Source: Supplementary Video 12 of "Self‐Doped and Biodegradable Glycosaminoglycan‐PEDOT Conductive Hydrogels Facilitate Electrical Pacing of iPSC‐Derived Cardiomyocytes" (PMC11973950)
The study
The authors make injectable hydrogels from glycosaminoglycans carrying side chains of the conductive polymer PEDOT, and test them with cardiomyocytes derived from human induced pluripotent stem cells, with and without electrical stimulation.

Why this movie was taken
It is listed as the baseline recording, without electrical stimulation, for cells on HepK-PEDOT ION (heparin-PEDOT hydrogel whose polymer was re-protonated on an ion exchange column, then neutralised for cell work). Cardiomyocytes from the GCaMP-WTC-11 line were seeded as a monolayer on the gel in a 5 mm PDMS well with platinum electrodes in the vertical configuration (one at the base, one above the gel). Green is the GCaMP calcium reporter, brighter when calcium rises. Widefield fluorescence, Tyrode buffer, 37 °C. Single panel, no labels. The methods give 60 s recordings; the frame interval and scale are not stated. Identification rests on the caption number; the file number (s009) does not match it, so the condition is not certain.

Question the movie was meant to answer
What calcium activity, if any, do the cells show without stimulation, and how is it distributed in time and across the field?

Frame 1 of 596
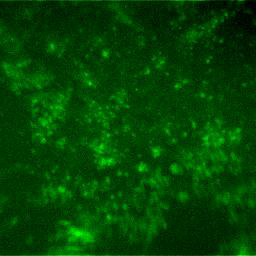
These human iPSC-derived cardiomyocytes sit on a heparin-PEDOT gel, probably the ion-exchanged version, and carry GCaMP, which brightens when cytosolic calcium binds it. In such cells, known from other work, an action potential opens L-type channels, the entering calcium triggers ryanodine receptors to release more from the sarcoplasmic reticulum, and the rise drives contraction. SERCA and the sodium-calcium exchanger then clear it. Immature cardiomyocytes often fire without a stimulus, and gap junctions can pass that excitation on, so a connected sheet flashes together while separated groups keep their own rhythms. With no stimulation, this recording asks whether the cells pace themselves, and whether they do so in unison.

The cells form a patchy layer rather than an even sheet: irregular clusters are separated by dim areas, and a few compact, rounded bodies, probably single cells or small clumps, lie between them. The dim areas may be bare gel, cells with low calcium, or cells out of focus, so gaps in coupling are only a guess. GCaMP signal is modest in most clusters and strongest in an elongated group near the lower edge. One frame cannot separate a calcium transient there from thicker cell packing, stronger reporter expression or lasting calcium overload; only change over time can.

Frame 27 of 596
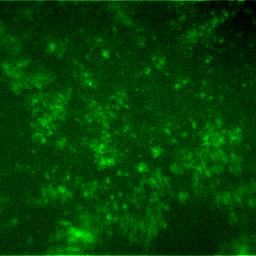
The cardiomyocytes fired one calcium transient and recovered, with no stimulus if this is the baseline recording, so at least some cells probably pace themselves. GCaMP rose across almost the whole field by frame 5, was falling by frame 10 and was near its starting level by frames 14 to 18, where it stays. If 596 frames span 60 s, the rise took under half a second and the decay about one. This fast-up, slower-down shape fits triggered release followed by SERCA and exchanger clearance, plus GCaMP's own slow unbinding.

Distant clusters rose together, and elongated cells lit up between them, so many dim areas I thought might be gaps hold quiet, connected cells. Gap-junction spread is likely; its direction is unresolved. The dark lower-right area stayed dark, perhaps bare gel. The right-hand cluster rose most and cleared last. Rounded bodies differ: those beside the left and central clusters flashed strongly with the sheet, whereas two between the central and right-hand clusters, like the elongated lower group, changed little, so their brightness is mostly steady signal. A third, next to the right-hand cluster, was already bright at frame 1 and had lost its extra signal by frame 5, as the sheet peaked. That cell seems to keep its own timing.

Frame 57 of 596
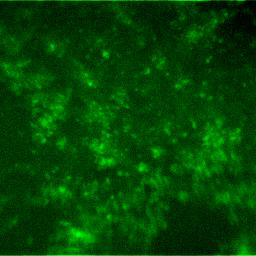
The cardiomyocytes fire again, which makes the activity look like a repeating rhythm rather than a single discharge. GCaMP is near rest at frame 27, high across almost the whole field by 32, falling at 37 and close to rest from 42 to 52. The two sampled peaks lie about 27 frames apart, roughly 2.7 s or 22 beats per minute if 596 frames span 60 s. Separated clusters and the spindle-shaped cells between them rise together again, so one pacemaker site with gap-junction spread is more likely than independent rhythms, though neither is visible directly.

One cell breaks step. The rounded body next to the right-hand cluster stays dark through the sheet's peak, lights up at about frame 38 as the sheet recovers, and is still bright near 46, when its neighbours are quiet. It can evidently fire without the sheet, so it is probably only weakly coupled to it.

The right-hand cluster again rises most and clears last, especially one compact spot, perhaps from slower calcium removal or thicker packing. The dark lower-right area stays silent within a rim of active cells, consistent with bare gel.

At frame 57 the same clusters brighten slightly; given the interval, this is probably the foot of a third transient.

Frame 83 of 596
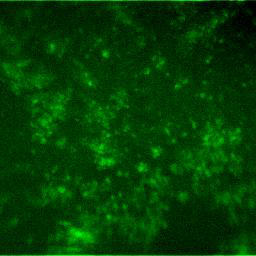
The cardiomyocytes complete a third calcium transient, confirming that the slight brightening at frame 57 was its foot. GCaMP is high across almost the whole field at frame 61, mostly down by 66 and at rest from 70 to 83. The sampled peaks at 5, 32 and 61 are 27 and 29 frames apart, a fairly steady rhythm near 21 beats per minute if the recording lasts 60 s, as expected of a single dominant pacemaker.

The early rise at 57 was already present in clusters on opposite sides of the field, with no clear starting site. Excitation therefore probably crosses the field within about a frame, or enters from outside it, too fast to show direction here.

The compact spot in the right-hand cluster is again slow to clear. The rounded body that fired late on the last beat now lights about two frames after the sheet and stays bright to about 69, so it may be following the sheet with a delay. From 70 to 83 no cell or cluster visibly flashes on its own. GCaMP returns to nearly the same resting level, so calcium removal appears to keep pace with each beat's load.

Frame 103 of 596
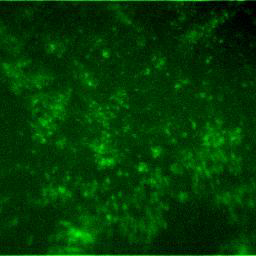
The cardiomyocytes fire a fourth field-wide calcium transient and are back at rest, so the rhythm continues. GCaMP is at its resting level at frame 83 and high in nearly every cluster by 86, which tightens the rise to three frames or fewer, about 0.3 s if the recording lasts 60 s. Such a fast, shared rise fits release triggered by a propagating action potential better than slow calcium diffusion from cell to cell. The sampled peaks are now 27, 29 and 25 frames apart; coarse sampling could explain that spread, so it is not evidence of an irregular pacemaker.

Recovery is less uniform than onset. By frame 90 the left clusters have dimmed clearly, while the compact spot in the right-hand cluster and two rounded bodies near the central cluster stay bright. The rounded bodies lose half their signal about as fast as most of the sheet, so a larger calcium rise, not slower removal, probably keeps them visible; the compact spot does lag slightly. By 93 most signal is gone, and from 96 to 103 the sheet is quiet. The rounded body that fires on its own timing lights close to this beat and fades by about 94. Two others near it barely change, consistent with unresponsive cells.

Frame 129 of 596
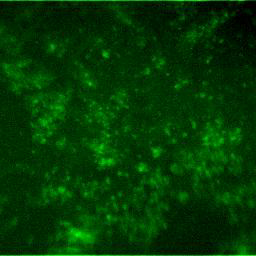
The cardiomyocytes fire a fifth shared transient and recover fully, so the rhythm holds. They are quiet at frames 103 and 107, GCaMP is high across nearly the whole layer at 112, still raised at 116 and near rest from 120 to 129. The sampled peaks now average about 27 frames apart, roughly 22 beats per minute if 596 frames span 60 s, with no trend toward speeding up or slowing. Each beat leaves a quiet interval longer than the transient, enough time to restore low resting calcium.

The compact spot in the right-hand cluster is again brightest at 112 and 116, yet it hardly stands out at rest. Thick packing or strong reporter expression alone should leave it brighter between beats, so a large calcium rise with slow clearance is now more likely. Elongated cells likewise fade almost completely. Two rounded bodies beside the right-hand cluster stay steadily visible, which suggests their signal comes mostly from material outside the beating network. The third behaves differently: it lights with this beat but is still bright at 120, when the sheet is near rest, so its calcium again follows a time course of its own.

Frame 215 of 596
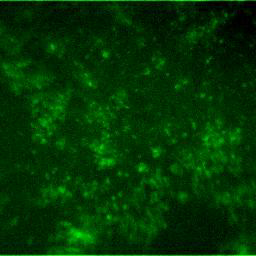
The cardiomyocytes fire three more field-wide transients and return to rest after each. GCaMP peaks near frames 140, 166 and 192, and the sheet is quiet in between. The beats follow one another, and the one at 113 to 114, by 26 to 27 frames, so the pacemaker holds its period through this stretch. At 189 clusters on opposite sides are already rising together, so the origin remains hidden.

The rounded body next to the right-hand cluster that lit with or after the earlier beats stays dark through all three, while the cells around it flash as usual. It has apparently dropped out of step altogether, as a cell with weak coupling might when the sheet fails to bring it to threshold.

The compact spot in the right-hand cluster is brightest at 192 and 195 but has faded by 199. Its extra delay is thus only a few frames, and a larger peak could account for much of it without slower calcium removal, which I favoured earlier.

Resting signal is slightly lower at 215 than at 129. The dark, cell-free-looking area and the steady rounded bodies lose signal too, so fading of the background is a likelier cause than falling calcium. There is no sign of calcium building up across beats.

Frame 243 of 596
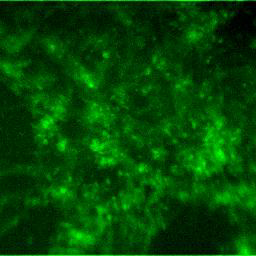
The cardiomyocytes complete another shared transient and begin the next. GCaMP is high across nearly the whole layer at frame 220, mostly down by 224, at rest from 229 to 238, then strongly raised again at 243. The peaks from 5 to 220 average about 27 frames apart, so a stable pacemaker still fits. The layer is dimmer at 243 than at 220 and probably still on the upstroke, so this is not evidence of a premature or weaker beat.

The rounded body next to the right-hand cluster fires again after missing three beats. It lights at about frame 221, some four frames behind the sheet, and stays bright to about 231 while everything around it has gone dark. Its calcium rise is thus late rather than shared, consistent with weak coupling.

By 224 even the compact spot in the right-hand cluster stands only slightly above its surroundings, further weakening the case for slow calcium removal there.

Compared with rest, the left cluster shifts toward the centre as calcium rises, and the rounded body beside it is drawn toward the lower group, while most other bodies move much less. The same displacement accompanies the earlier beats, so contraction following calcium release is the likely cause.

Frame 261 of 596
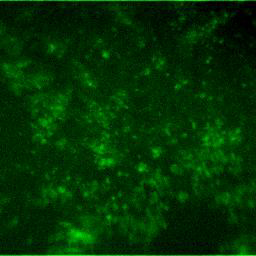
The cardiomyocytes finish the beat that was starting at frame 243, confirming it was an upstroke and not an early or weak beat. GCaMP peaks near 246, is falling at 249, close to rest by 252 and steady to 261. The gap from the peak at 220 is 26 frames, so the pacemaker still keeps its rhythm.

The peak is not quite simultaneous. The left cluster is already near its maximum at 243, while the right-hand cluster still brightens strongly to 246. This could be a short conduction delay or a slower, larger calcium rise in the right-hand cells. The compact spot there stays intense at 249 while its surroundings dim, yet has faded by 252. A prolonged peak, or a saturated signal, followed by brisk removal explains this better than persistently slow clearance.

Parts of the left cluster have also shifted back outward at rest, which makes contraction and relaxation more plausible, though brightness changes could still mimic it.

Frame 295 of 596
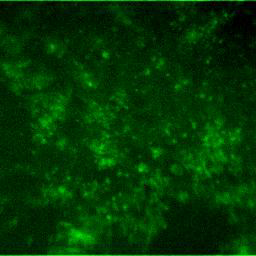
The cardiomyocytes complete another shared calcium transient and start the next, so the pacemaker holds its rhythm. GCaMP is well up by frame 269, peaks near 272, is falling at 275, close to rest by 279 and flat until 292. The peak follows the one at 246 by 26 frames. The ten intervals since frame 5 average 26.7 frames, about 22 per minute if the recording lasts 60 s.

The right-hand cluster again peaks later: the left cluster is already bright at 269, while the compact spot becomes intense only at 272, persists at 275 and fades by 279. The repeat makes this a stable property of those cells. At 295, however, the left, central and right-hand clusters brighten faintly together, probably the foot of the next beat. That shared onset favours a slower, larger calcium rise in the right-hand cells over conduction delay, although a delay shorter than a frame would be missed.

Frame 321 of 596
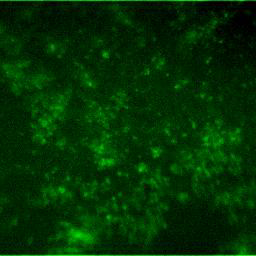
The cardiomyocytes complete another field-wide calcium transient, confirming that the faint brightening at frame 295 was its foot. GCaMP is high across the layer at frame 299, mostly down at 304, close to rest by 308 and flat to 321, with no stray flash between beats. The peak comes 27 frames after the last one, so the pacemaker probably still keeps its period. The compact spot in the right-hand cluster is again brightest at 299 but only slightly raised at 304, which again fits a large, briskly cleared calcium rise.

At the peak, broad and spindle-shaped cells fill the spaces between clusters, then nearly vanish, leaving a granular pattern that changes little from beat to beat. The beating network is therefore more continuous than the resting clusters suggest. Some of those steady grains may be autofluorescent debris or unresponsive cells on or among the cardiomyocytes, though GCaMP alone cannot identify them.

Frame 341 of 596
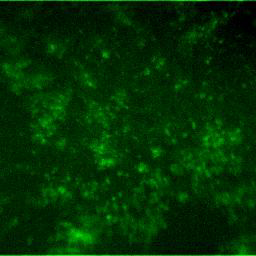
The cardiomyocytes fire another shared calcium transient and return to rest. GCaMP jumps from its resting level at frame 321 to high across nearly the whole layer by 324, is partly down at 328, close to rest at 331 and flat from 334 to 341. The beat begins about 27 frames after the last, and the average since frame 5 is also about 27, so the pacemaker shows no clear drift.

Recovery again differs between cells. By 328 the left cluster and many cells between clusters have dimmed, while the compact spot in the right-hand cluster is as intense as at 324 or more so. Rounded bodies beside the left and central clusters also stay bright. By 331 the compact spot is only slightly raised. These cells probably reach a larger or longer calcium peak, then clear it briskly, perhaps through differences in action-potential duration or store release, which GCaMP cannot separate.

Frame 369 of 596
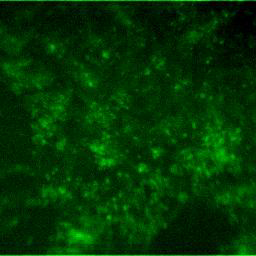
The cardiomyocytes pause, then fire one field-wide beat. On the previous rhythm they should have fired near frame 351, but GCaMP stays at rest from 335 to 360, then is high across the layer at 364. The delayed beat begins 38 frames after the last one, about 3.8 s if the recording lasts 60 s, against the usual 2.7 s. All twelve earlier intervals were between 26 and 28 frames, so this is a clear break in a steady rhythm.

A single blocked beat should give a gap near 53 frames, so a slowed or reset pacemaker, or takeover by a slower site, is more likely; GCaMP cannot tell these apart. In beating spheroids of human iPSC-derived cardiomyocytes, stimuli early in the cycle either have little effect or lengthen that cycle (PMC12900431), so a small discharge that never spread here is one possible trigger. None is visible during the wait.

Clusters and spindle-shaped cells still fire together, so the sheet remains coupled. By 369 most cells are near rest, with the compact spot in the right-hand cluster last to clear, as before.

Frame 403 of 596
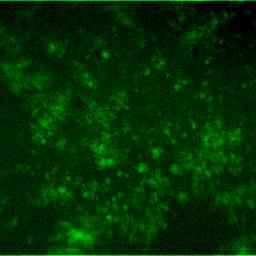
The cardiomyocytes fire another field-wide calcium transient soon after the long pause, so the pause looks like a single skipped stretch, not lasting slowing. GCaMP is at rest from frame 377 to 383, high across nearly the whole layer at 387 and 390, falling at 393 and near rest from 397 to 403. The beat begins 25 frames after the delayed one, slightly sooner than the usual 26 to 28.

Had the old rhythm continued beneath a blocked beat, the next firing would have fallen near 377, when the sheet was quiet. The cells instead keep time from the delayed beat, which fits a pacemaker reset or a brief takeover by another site, though neither is visible.

The left cluster already dims slightly from 387 to 390 while the compact spot in the right-hand cluster stays intense; it has faded by 397. Its prolonged, large peak thus survives the pause, and resting calcium shows no lasting rise. At 402 and 403 the rounded body next to the right-hand cluster begins to brighten by itself in a quiet sheet, after staying dark for several beats.

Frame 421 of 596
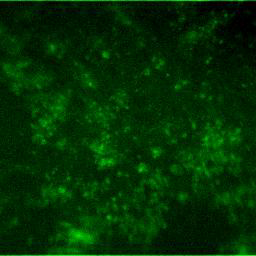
The cardiomyocytes fire a second closely spaced beat after the long pause, so the pacemaker has resumed regular firing without another long gap. GCaMP stays at rest across the sheet through frame 409, is high across nearly the whole layer at 412, falling by 415 and back near rest by 421. Both intervals since the delayed beat are 25 frames, shorter than any of the twelve before the pause. The rhythm may have quickened slightly, though two beats are few; the slower firing of the pause clearly did not persist.

One cell fires on its own between the beats. The rounded body next to the right-hand cluster stays bright from 403 to 410 while all its neighbours are at rest, about midway between two sheet beats. It must therefore be able to excite itself, or release calcium spontaneously, and it neither triggers the sheet nor waits for it. Coupling to the sheet is probably weak there.

The sheet's onset still fits within three frames over the whole field, so the pause left coupling elsewhere apparently intact. From 412 to 415 the left cluster dims while the compact spot in the right-hand cluster holds its peak; by 418 it is falling and by 421 it is only slightly raised. Resting GCaMP at 421 matches 403, so the beat leaves no lasting calcium load.

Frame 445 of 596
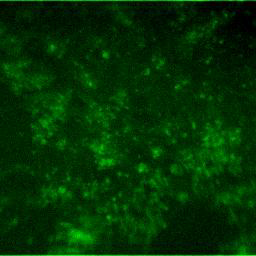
The cardiomyocytes fire a third beat at near-normal spacing after the long pause, so regular pacemaking continues. GCaMP stays at rest through frame 433, is high across nearly the whole layer at 437, partly down at 441 and near rest by 445. The three intervals since the delayed beat began are each close to 25 frames, below the 26 to 28 before the pause. A slight quickening is now likely and is spread evenly over the three, perhaps from a pacemaker reset or a different site leading; nothing here shows the site.

Cell differences also persist. Most clusters dim from 437 to 441, while the compact spot in the right-hand cluster stays as intense or brighter, then fades by 445. The rounded body that fired alone between the last two beats now lights together with the sheet, so it may be captured again. Its two rounded neighbours barely change, so those probably remain outside the beating network.

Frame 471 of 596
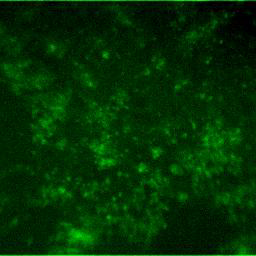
The cardiomyocytes fire a fourth beat at near-normal spacing after the long pause, so self-paced firing continues and the slight quickening gains support. GCaMP stays at rest through frame 458, is high across nearly the whole layer at 462, clearly falling at 467 and near rest by 471. The four intervals since the delayed beat are all about 25 frames, against roughly 27 before the pause. A small lasting shift in the pacemaker cells or a different leading site could cause it; GCaMP shows neither.

The onset is again shared between separated clusters, so coupling looks intact. At 467 most cells have dimmed while the compact spot in the right-hand cluster remains intense, then fades by 471. Its longer transient therefore persists at the slightly faster rate, with no residual rise in resting calcium. The rounded body beside that cluster lights a few frames after the sheet and is still raised as its neighbours go dark, so it seems to follow with a delay.

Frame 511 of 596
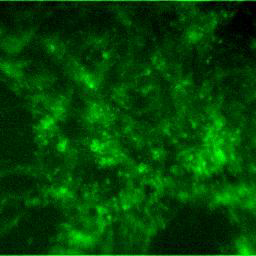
The cardiomyocytes complete a fifth beat at near-normal spacing after the long pause and begin a sixth, so the slightly faster rhythm has lasted. GCaMP is just rising at frame 485, high across the layer by 488, falling at 491, near rest from 495 to 508 and strongly raised again at 511. The six intervals since the delayed beat are all about 25 frames, while the twelve before the pause averaged nearly 27 and none was shorter than 26. A shift in the pacemaker's own rate or a different leading site could cause the quickening.

At 485 the left, central and right-hand clusters brighten faintly together, so a changed leading site, if there is one, stays hidden. At 511 the left cluster and its rounded neighbour are bright while the compact spot in the right-hand cluster is still below its level at 488, matching its usual later peak.

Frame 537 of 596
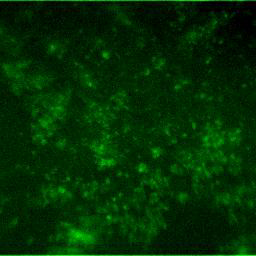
The cardiomyocytes finish the sixth beat after the delayed one, then stay quiet longer than the recent rhythm predicts. GCaMP is high across nearly the whole layer at frames 511 and 515, near rest by 520 and flat to 537. That beat began at about 510, so at 25 frames per beat the next should have started by about 535. The preceding intervals were almost identical, so even this short overrun stands out. It would still fit the earlier spacing of 26 to 28 frames, however, and frame 537 cannot show whether another pause has begun.

From 511 to 515 the compact spot in the right-hand cluster intensifies, then joins the rest by 520, so calcium removal remains brisk. Resting GCaMP shows no build-up, and no cell or cluster fires alone during the wait, consistent with the coupled sheet depending on one leading pacemaker.

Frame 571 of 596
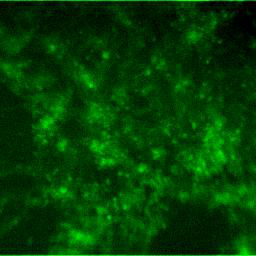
The cardiomyocytes pause a second time and then resume, so occasional long gaps seem to belong to this self-paced rhythm. GCaMP stays at rest across the sheet through frame 545 and is high across nearly the whole layer by 548, about 37 frames after the last onset (3.7 s if the recording lasts 60 s). The next beat is already rising at 571, only about 24 frames later. The first pause was therefore not a single skipped stretch.

Both pauses last about 1.5 cycles, well short of two, so a delayed or reset pacemaker, or a switch of leading site, again fits better than one blocked beat.

The rounded body next to the right-hand cluster lights before the sheet this time, at about frame 544, while its neighbours are still at rest until 546. It is unlikely to be the trigger, since the sheet follows some three frames later and then rises everywhere at once, and on earlier beats this cell fired late or not at all.

Separated clusters and the elongated cells between them again fire together, so the delay probably lies in pacing rather than coupling. The compact spot in the right-hand cluster is still at its peak at 551 and only slightly raised by 556.

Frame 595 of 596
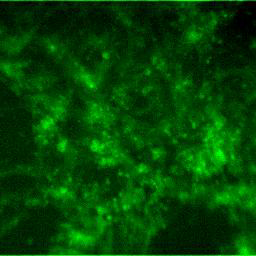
The cardiomyocytes complete the beat that was starting at frame 571 and are firing another as the recording ends, so pacing has again recovered from a pause. GCaMP peaks near 575, is mostly down by 579, stays at rest from 583 to 591 and is high across nearly the whole layer at 595. The two intervals since the second pause are about 24 and 23 frames, the shortest of the recording. The beats after the first pause also came closer together than before it, so a quicker rhythm seems to follow each pause, perhaps as the pacemaker resets or the leading site changes.

The left cluster dims from 571 to 575 while the compact spot in the right-hand cluster intensifies, keeping its late peak and brisk clearance. The rounded body beside that cluster lights behind the sheet and is still bright near 581, when its neighbours have faded, and it has not joined the final beat by 595.

Overall, the movie shows 23 field-wide transients, the last cut off by the end, and one clear exception to unison in that loosely coupled cell. If unstimulated, this is a coupled, self-paced sheet beating about 22 times per minute (assuming 60 s), with occasional delays.

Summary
The cardiomyocytes behave as one coupled sheet, with at least one loosely coupled cell. Probably a leading pacemaker excites the sheet through gap junctions, and each excitation releases calcium that is quickly cleared; neither pacemaker nor junctions are visible directly. There are 23 field-wide transients, the last cut off by the end of the recording.

Each beat rises within about three frames and is near rest after roughly ten. Thirteen beats run at intervals of 26 to 28 frames up to about frame 326. A pause of about 38 frames follows, then seven beats almost exactly 25 frames apart (about 364 to 514), a second pause of about 37 frames, and beats near 550, 574 and 596. The mean rate is about 22 per minute. A companion recording of the same field, paced at 1 Hz, beats every 10 frames, so a frame is 0.1 s if both were taken at the same rate. Separated clusters and the spindle-shaped cells between them rise together. Resting signal falls by about 30%, but so does the dark area, so this is probably background fading; nothing suggests calcium building up.

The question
Largely answered. The cells show repeated, field-wide calcium transients, regular apart from two pauses. Most clusters and intervening cells take part; the dark lower-right area and some rounded bodies do not. Half-rise times across the field differ by only about 0.6 frame (60 ms), with no coherent wavefront, so direction and origin stay unresolved. One rounded body next to the right-hand cluster follows its own timing: it fires about 15 times, often with or just behind the sheet, but misses seven beats, fires alone near frames 402 to 410 and starts ahead of the sheet at 544. Other small independent events could be missed. Finding the same field in the paced companion, which is the stimulated ION gel in the vertical configuration, strongly supports reading this movie as its unstimulated baseline. Baseline cells on heparin gel without PEDOT also beat on their own in another recording of the study, so self-pacing does not require the polymer; what the gel adds cannot be judged from this movie.

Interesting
First, both pauses last about 1.5 cycles, and the beats after each come sooner than before it. The order of activation within the field is the same before and after, so nothing shows the leading site moving, although a site outside the view could have changed. A hidden, unpropagated discharge could have reset the pacemaker: in human iPSC-cardiomyocyte spheroids, stimuli early in the cycle have little effect or lengthen it (PMC12900431). The timing is firm; the mechanism is a guess. Fast voltage mapping over a wider field, with longer recordings, would test it.

Second, the loosely coupled cell shows that contact with a beating sheet does not guarantee capture. It may have few gap junctions, sit partly off the layer, or release calcium spontaneously. Confidence in its independence is high, in the cause low. Connexin staining and voltage imaging would help.

Third, the compact spot in the right-hand cluster starts with its neighbours but stays high longer. Its own signal saturates, so its true peak is unknown, but the unsaturated tissue around it also decays about half a frame later than cells farther off in the same cluster. It may have longer action potentials or larger store release; confidence is moderate. Shorter exposures and caffeine-evoked release would help.

Fourth, the left cluster shifts toward the centre on beats and its rounded neighbour is drawn toward the lower group, most strongly about 0.3 s after the GCaMP peak, and both return at rest. Dim-at-rest and steadily bright structures both move, so contraction straining the gel is likely and brightening alone is not enough. This movement may also contribute to the early dimming of the left cluster. Beads in the gel, or a myosin inhibitor such as blebbistatin, would separate movement from calcium.

